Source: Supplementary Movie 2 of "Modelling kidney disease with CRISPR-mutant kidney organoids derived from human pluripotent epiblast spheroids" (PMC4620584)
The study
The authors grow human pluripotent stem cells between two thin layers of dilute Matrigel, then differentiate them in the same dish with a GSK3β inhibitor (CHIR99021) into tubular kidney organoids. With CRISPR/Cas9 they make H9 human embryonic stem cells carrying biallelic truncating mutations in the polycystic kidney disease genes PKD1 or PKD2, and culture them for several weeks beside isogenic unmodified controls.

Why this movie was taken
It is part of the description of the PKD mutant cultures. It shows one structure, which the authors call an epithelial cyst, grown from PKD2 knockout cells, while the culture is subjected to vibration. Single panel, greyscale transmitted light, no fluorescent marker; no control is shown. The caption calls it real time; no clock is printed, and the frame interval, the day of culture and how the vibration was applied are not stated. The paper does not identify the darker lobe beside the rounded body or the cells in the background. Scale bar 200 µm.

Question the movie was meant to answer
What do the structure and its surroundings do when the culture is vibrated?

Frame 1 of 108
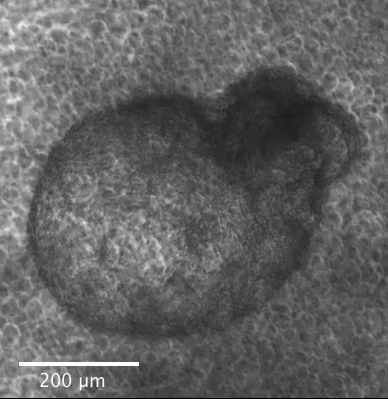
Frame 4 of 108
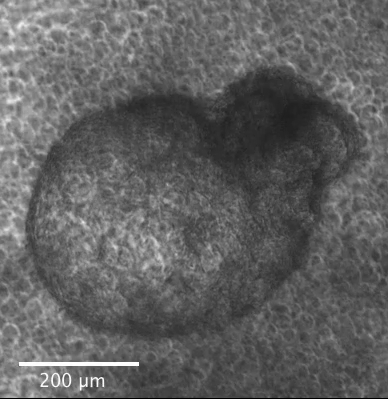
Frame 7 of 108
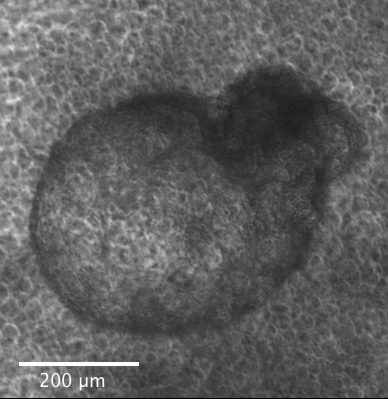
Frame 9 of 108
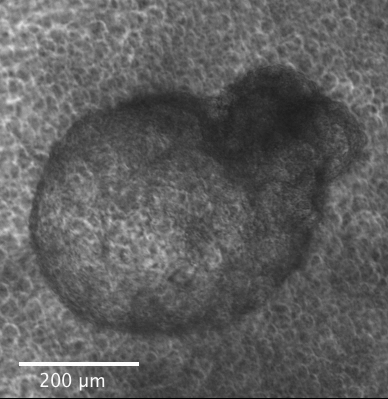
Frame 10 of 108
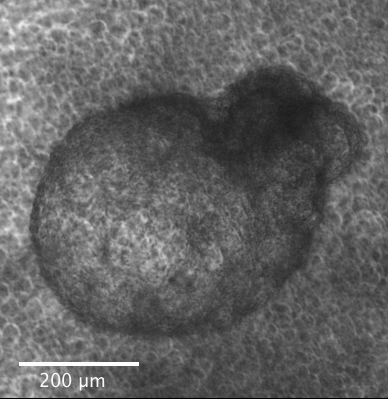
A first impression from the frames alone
The PKD2-knockout cyst is mechanically almost uncoupled from the cell layer, yet returns to the same place. Seen: the body swings by about 2 to 8 µm between views while the surrounding cells mostly shift by less than 1 µm (about 2 µm at frame 91), and at frame 106 it is back within about 1 µm of its calm position (frames 49 to 70). Known: tubular organoids in this kind of culture grow within an adherent layer, so a structure about 0.5 mm across that sways over its neighbours has lost most of its broad contact or never had it. Inference: the cyst lies mostly above the layer on a soft, limited attachment, perhaps a stalk of parent tubule or matrix strands. Growth out of the layer or weaker adhesion after polycystin-2 loss could both produce this, and loss of attachment could itself let a cyst expand. There is no control.

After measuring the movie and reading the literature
Kidney cyst wobbles on a tether when shaken
When the dish is vibrated, the one mutant kidney cyst filmed sways by up to about 5 µm over an almost still cell layer and settles back to the same place, which is what the authors already wrote that this movie shows.

What cannot be tested comes first. This is one cyst in one movie, with no vibrated control, no tubular organoid identifiable in the field and no side view. Neither other movie opened involves vibration. So the width of the attachment, and any role of polycystin-2, stay open.

What is seen is clear. There are about 36 distinct views, because the image changes mainly every third frame. Tracking recovered known shifts to about 0.2 µm or better. The cyst body moves 2.2 µm rms and up to 5.1 µm from its calm position, with steps up to 7.0 µm. Four boxes in the surrounding layer move about 0.4 µm rms. The cyst moved more than 1.5 µm relative to the layer in 17 of 36 views, and more than the layer's own displacement in 35 of 36. At frame 106 it is within 0.3 µm of its frame-64 position. Camera shake would move both alike, so the first reader's observation stands.

Some measurements are less tidy. Cyst and layer amplitudes rise together (Spearman 0.75, n = 36), yet at frames 39-45 the cyst moves about 2 µm while the layer moves at most 0.17 µm, so there is no clean decay. Fluid movement could do this, but it was not measured. The lobe moves less than the body in 16 and 17 of 17 moving views with two inner boxes, but in only 13 and 15 of 17 when another reference view is used. A fitted pivot wanders outside the structure. An attachment near the lobe is therefore only a possibility; tilt or a lower lobe would look the same.

Return to the same place implies an elastic restraint (inference). A limited tether is my preferred reading, mainly because the authors, who handled the cultures, say so. Their text states that the cysts 'remained tethered to the underlying matrix, but moved freely in response to vibration', unlike tubular organoids, citing this movie. Fig. 7g shows another cyst joined to tubules, and Movie 3 has a separate top view of its cyst. Figs 2 and 8 and Supplementary Figs 3, 7 and 8 add nothing on attachment.

The reader's further ideas are untested here. Reduced early adhesion is published for cells lacking polycystin-1, and suspension culture is known to favour cyst formation. Isogenic cultures essentially made no cysts for comparison.

Verdict: real, and already the stated message of the movie. Only the size and unevenness of the sway in one cyst are added.

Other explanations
1) Soft, tall body on a broad base, swaying at its upper part (about 12%). For: motion is graded and match scores fall. Against: the authors' words 'tethered ... moved freely'. Layer drag cannot decide it, since the base lies under the outline. Needs a side view.
2) PKD2 loss weakens adhesion (about 10% as a contributing cause; untested). For: cells lacking polycystin-1 adhere less in the first hours after plating. Against: other gene and cells, early adhesion only. No size-matched control is possible here, as isogenic cultures essentially made no cysts.
3) Loss of attachment helps expansion (untested here). For: suspension culture raises cyst formation. This movie gives no order of events.
4) Camera shake, drift or stabilisation (under 2%): four background boxes move 0.4 µm rms against 2.2 µm for the cyst.
5) Self-driven movement (under 3%). For: frames 39-45, when the layer is nearly still. Against: amplitude follows the layer overall (Spearman 0.75), fluid can carry the cyst without moving the layer, and the caption states vibration.

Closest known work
Nearest: PMC4620584 (source; opened, passages read). Same movie, same statement; it gives no numbers. What is left as new is only the size of the sway in one cyst and the smaller movement of the lobe.
PMC9789147 (opened): PKD1/PKD2 organoids detached into suspension readily form cysts; cysts form from peripheral epithelium while internal tubules tend to stay anchored. Same kind of organoid, no vibration test.
PMC5849153 (opened): commentary on Cruz et al. 2017 (that paper not opened): adherent forces affect cyst formation and suspension makes it efficient.
PMC4437554 (opened): cells lacking polycystin-1 adhere less early after plating; different gene and cells.
PMC13508657 (not opened; search abstract only): Bicc1 and Pkd1 knockout cells have decreased adhesion.
PMC11864154 (opened): PKD organoids moved to suspension to form cysts; no tether data.

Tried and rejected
Gradient-based tracker: failed its injected-shift control; unused. Bottom-of-cyst box: held the scale bar; its replacement holds background and is whole-pixel; not relied on. Bleb ratio 0.38: its box includes background, so replaced by boxes placed inside the lobe. Single pivot: fitted point wanders outside the structure. Static see-through layer inside the body: improved the fit no more than the opposite-shift control. Drag of the layer: none beyond 30 µm; the 10-13% nearer is attributed to windows overlapping the outline, not separately tested. Simple decay of the sway: contradicted at frames 39-45. Direction of cyst against layer motion: computed, not used because the relative vector contains the layer's own motion and is biased towards opposition.

